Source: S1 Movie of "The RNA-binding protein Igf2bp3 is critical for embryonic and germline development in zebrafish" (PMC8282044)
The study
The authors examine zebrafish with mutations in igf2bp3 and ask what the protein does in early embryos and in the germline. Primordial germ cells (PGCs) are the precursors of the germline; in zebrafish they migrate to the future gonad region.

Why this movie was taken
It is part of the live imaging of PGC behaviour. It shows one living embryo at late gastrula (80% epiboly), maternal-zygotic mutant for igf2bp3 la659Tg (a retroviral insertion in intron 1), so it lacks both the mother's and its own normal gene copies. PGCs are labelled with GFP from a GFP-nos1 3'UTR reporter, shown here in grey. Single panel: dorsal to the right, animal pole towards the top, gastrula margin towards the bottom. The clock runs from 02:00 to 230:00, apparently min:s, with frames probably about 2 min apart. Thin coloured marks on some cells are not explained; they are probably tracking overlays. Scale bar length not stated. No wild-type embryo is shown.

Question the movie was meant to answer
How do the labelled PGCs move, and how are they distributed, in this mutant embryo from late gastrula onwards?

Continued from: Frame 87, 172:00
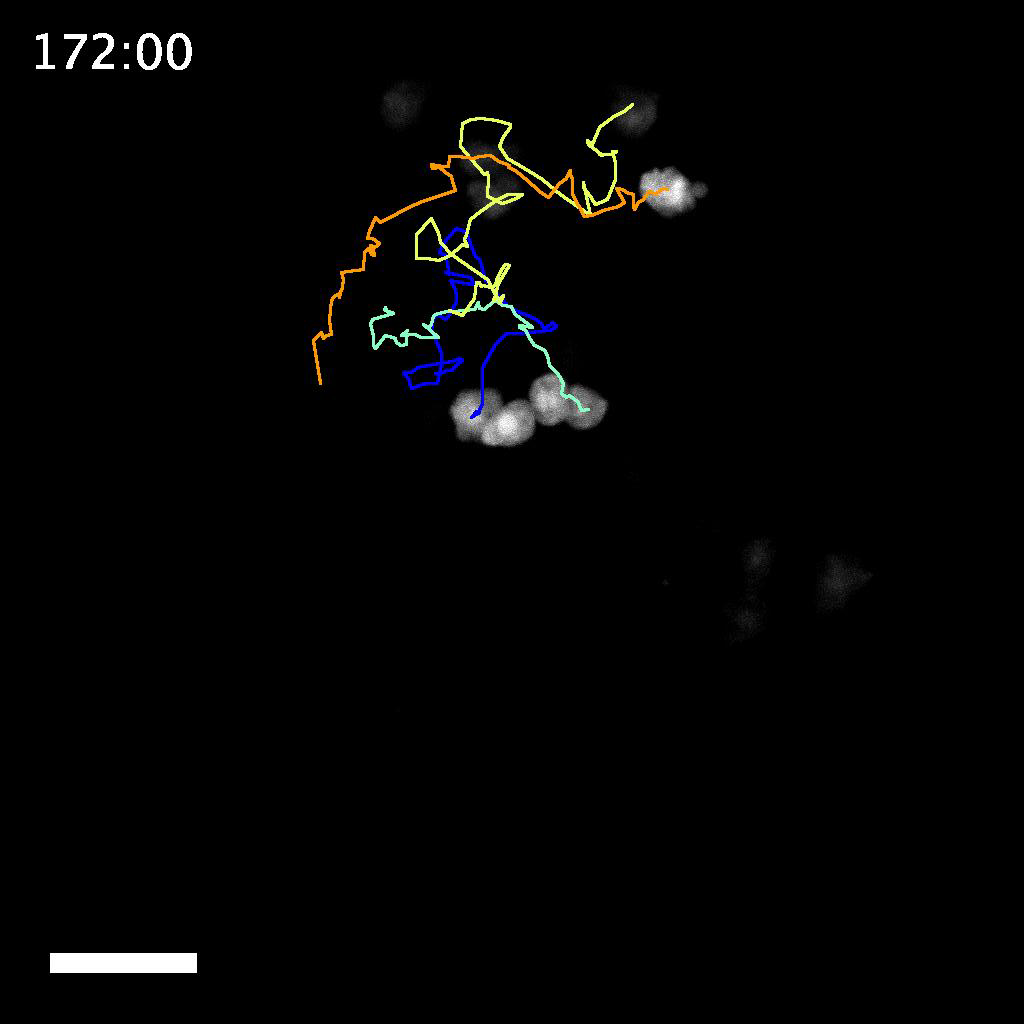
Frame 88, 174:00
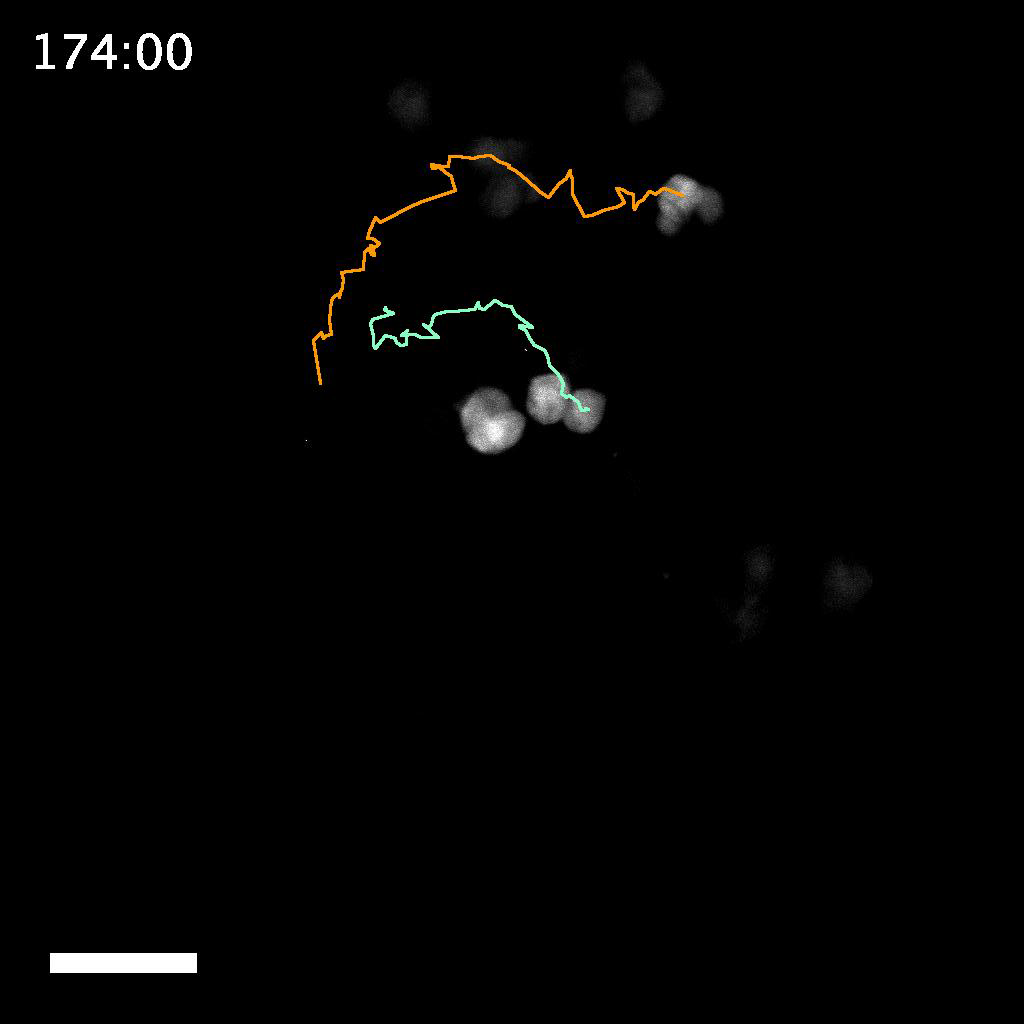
The mutant PGC chain splits at its weakest contact. The two middle cells, which I take to be the newborn sisters, lose their narrow junction as the marginal one moves ventrally and packs against its ventral neighbour, leaving a dark gap. The dorsal pair barely moves, so local crawling or a pull from the ventral contact explains this better than tissue flow. The bright patch in the ventral pair fits cells overlapping in depth rather than new GFP. The sisters are thus fully apart about 24 min after dividing, and kinship does not keep them together.

The brightest animalward PGC changes from a round body with one small dorsal bleb to a three-lobed cell, with broad dorsal and marginward lobes at once. Competing blebs suggest unsettled polarity, as in a tumble; unequal lobes without a spherical stage make division unlikely. Its partner elongates and moves animalward by about half a cell width.

Two tracks end here, but their cells remain visible, so this is not cell loss. The dorsal group hardly changes.

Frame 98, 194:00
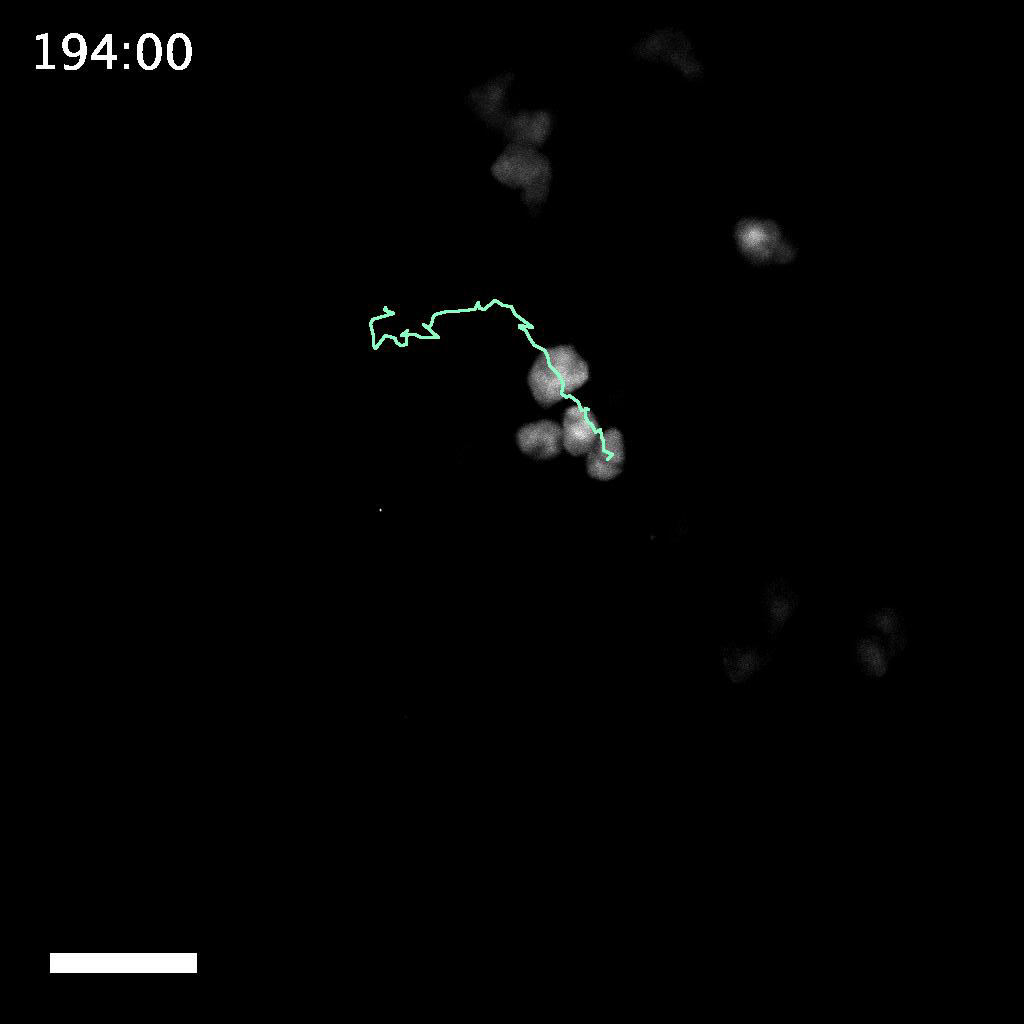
The ventral mutant PGC group rebuilds after one cell reverses polarity. That cell stretches ventrally and animalward by 178:00, still touching its partner, then withdraws the extension after 184:00. It blebs animalward and dorsally by 188:00 and moves dorsally by more than a cell width to round up on the group's animalward side. Its partner shifts dorsally while the other two move marginward, so three cells now form a compact chain. If my identities hold, the sisters meet again, and their separation was temporary. The large rounded cell could be entering mitosis, pausing or overlapping another PGC.

The brightest animalward PGC contracts its competing lobes, repolarises and gains over a cell width dorsally and somewhat marginward. Its track ends, but the cell persists. A faint ventral PGC moves dorsally to meet the previously faded one, forming another loose contact.

The dorsal group moves marginward. Its dorsalmost cell elongates by 184:00 and appears as two similarly faint bodies by 190:00–194:00, possibly a division, but without clear spherical rounding a lobed cell remains possible.

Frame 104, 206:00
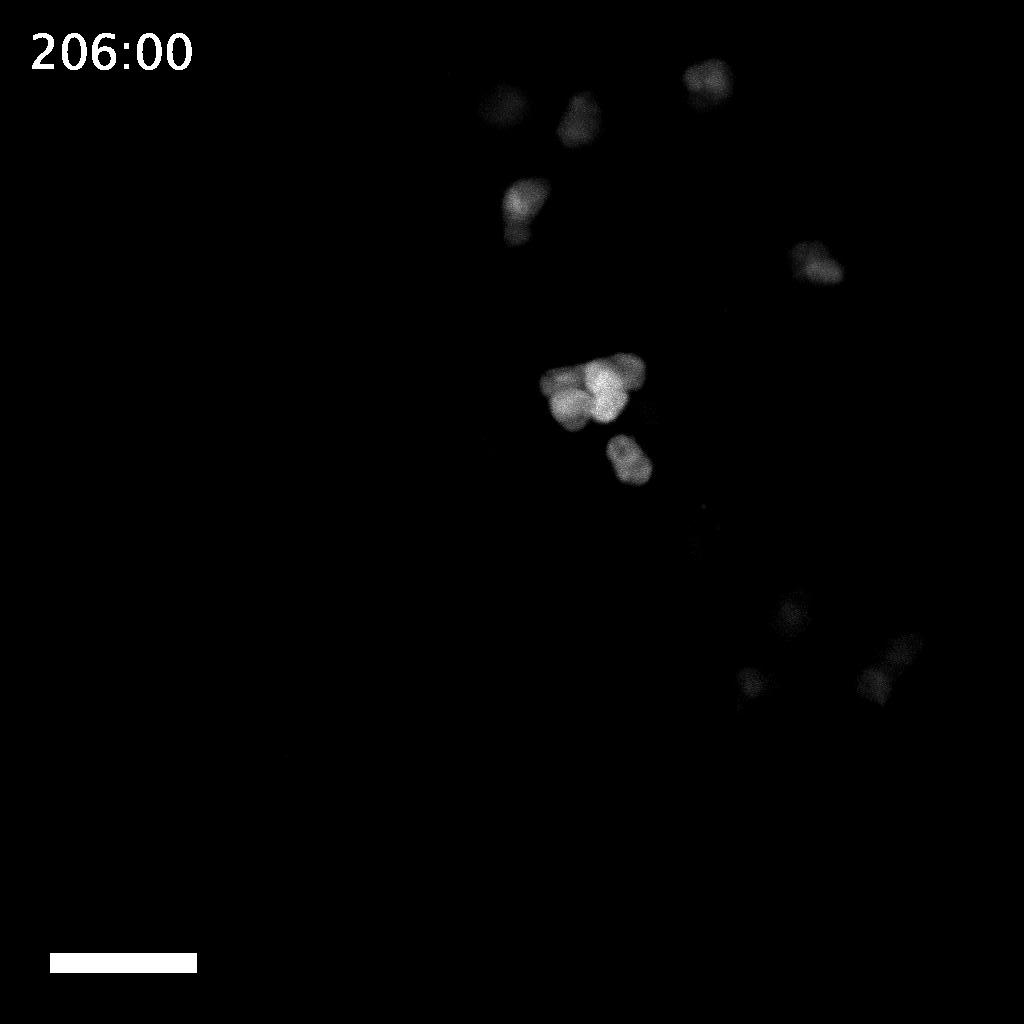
The ventral mutant PGCs concentrate animalward and leave one member behind. Two cells from the chain move animalward and dorsally by roughly three-quarters of a cell width and pack against the large rounded cell, while the tracked cell edges dorsally and is clearly detached by 206:00. This suggests weak contacts and separate polarities. The large cell becomes lobed from 196:00 without a clean two-sphere stage, and the mass shows about four bodies by 206:00. That weakens mitotic entry and favours hidden overlap or large blebs, although an obscured division is possible; the bright core fits overlap in depth.

The animalward contacts loosen too. The lower PGC bends, swaps lobes and gains marginward, with a small marginal lobe, while its neighbour moves dorsally by about a cell width. The formerly brightest PGC repeatedly redirects its blebs yet advances over a cell width dorsally.

The dorsal group creeps marginward. The dorsalmost two bodies persist and lie slightly farther apart, strengthening the case for two cells, though not proving division. Gathering remains local and reversible.

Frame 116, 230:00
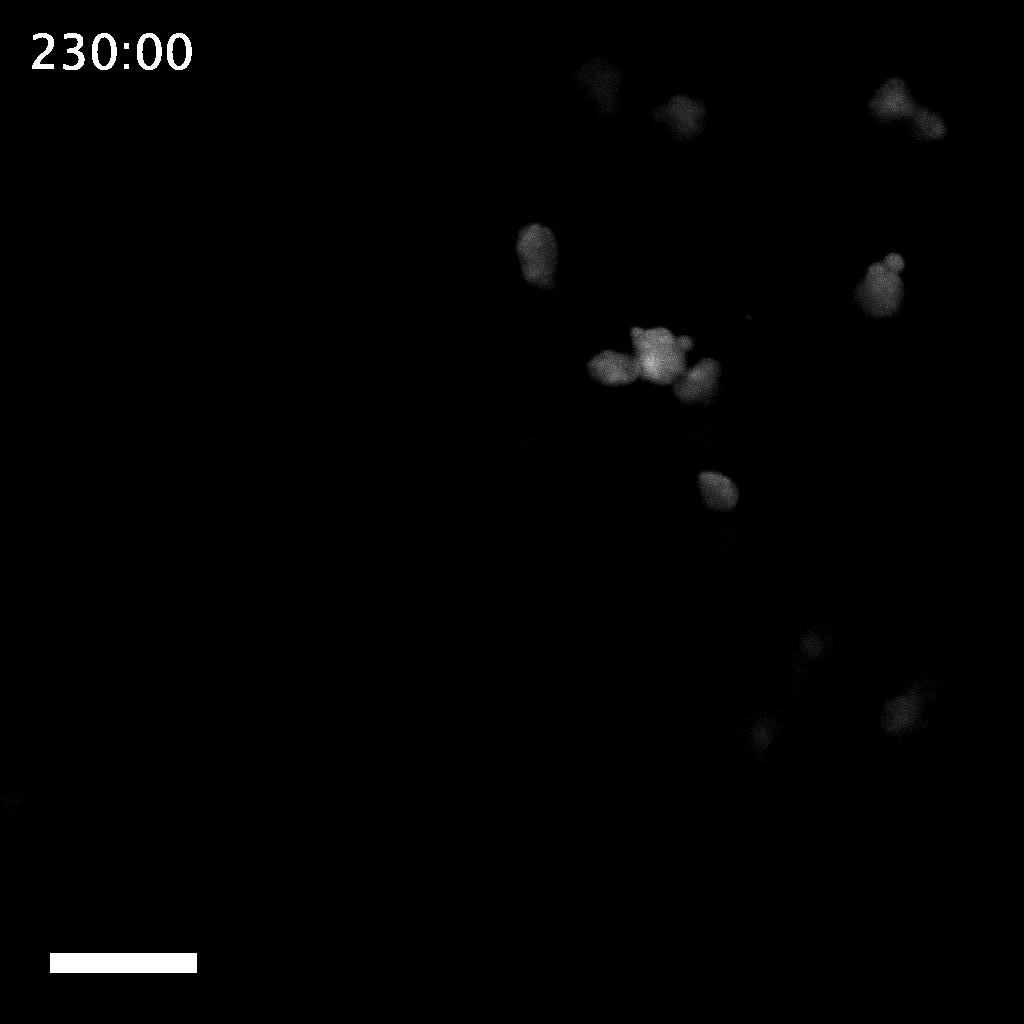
The mutant PGCs keep crawling and regrouping to the end, without all gathering in one place. In the ventral group, the rounded cell pulls to the edge by 210:00, the cells pack together again by 218:00–222:00, then spread into a chain by 230:00. Its broad middle body, probably overlapping PGCs, bears several small blebs. The detached cell shifts dorsally and marginward, widening its gap from the group.

The fastest animalward PGC travels about four cell widths dorsally. By 230:00 it adjoins a smaller body, either a large bleb or another PGC; no equal round pair suggests division. Below it, the formerly brightest PGC shortens by 226:00, then grows a round bleb animalward and dorsally, so its polarity is still changing.

The dorsal group creeps marginward and slightly dorsally. Its two dorsalmost bodies nearly merge, weakening my case for separate cells. Faster dorsal travel by animalward cells fits uneven convergence, or embryo rotation, plus crawling. Motility and division thus persist without Igf2bp3, but only a wild-type comparison could show whether this scattered distribution is abnormal.

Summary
Zebrafish PGCs reach the gonad region by bleb-driven crawling, guided by Cxcl12a in other work, while gastrulation carries them along. This embryo, lacking maternal and zygotic Igf2bp3, still has PGCs that retain the nos1 3'UTR reporter. At 02:00 they form a loose, mostly ventral band. They alternate polarised crawling with blebbing pauses and reversals, on top of a shared dorsal shift that probably reflects convergence. The dorsalmost cell apparently sheds a small fragment at 06:00–08:00. The brightest PGC rounds up by 12:00 and divides at 24:00–26:00; its daughters separate visibly by 40:00. Ventral cells pack together by 80:00, disperse by 116:00 and later regroup repeatedly. A dorsal PGC divides at 118:00–120:00, and a daughter of the first division, if tracked correctly, divides at 148:00–150:00. From about 116:00 the dorsal cells move marginward, while some animalward PGCs later travel far dorsally. By 230:00 the cells remain scattered, with a small ventral chain and separate animalward and dorsal cells. The recording then runs on to 358:00 as most cells shift dorsally out of view.

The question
The movie answers partly. The mutant PGCs move by individual, frequently redirected crawling combined with tissue movement: neighbours take opposite paths at 56:00–64:00, and the dorsal daughter of the first division loops for about two hours yet ends its track only about one cell width from where it began. Their distribution shifts dorsally overall but spreads along the animal–marginal direction, with only local, reversible grouping; compare 02:00 with 230:00. Motility and division therefore do not strictly require Igf2bp3 here. No wild-type embryo is shown in this movie. In the study's separate wild-type movie at bud stage, tracked PGCs instead move along nearly parallel paths toward the midline, so the looping here may be abnormal, but stage, view and time scale are not matched. Speed, directionality, cell number and scattering therefore cannot be judged from this movie alone. It follows one embryo in projection and cannot cleanly separate crawling from drift.

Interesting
1. The bright lineage divides without growing: the spheres before its two divisions and the final daughters each differ by about a fifth in diameter, as halving of volume predicts. Smooth rounding lasts about 10 min before the first division and about 14 min before the next. PGCs divide about three times on average during migration in other work (PMC8260996), so this may be the normal programme. The divisions are fairly certain, the lineage probable. Histone and membrane markers in mutant and wild-type PGCs would test whether Igf2bp3 changes the interval.

2. PGC contacts form and break repeatedly, and sisters part, so kinship does not hold them. Weak adhesion within a Cxcl12a-rich region is possible. The loosening is well supported, its cause a guess. Cxcl12a imaging, *cxcr4b* loss and E-cadherin perturbation would separate guidance from adhesion.

3. GFP starts very unequal, and the brightest lineage is dimmer by 230:00. Unequal germ-plasm inheritance, followed by reporter loss, could explain this; division alone halves the amount per cell, not the concentration. But the summed GFP of all cells falls and recovers more than once, so depth contributes strongly and simple bleaching does not fit. Depth-corrected imaging with a stable second label and counts of reporter and germ-plasm mRNA per PGC, compared with wild type, would test it.

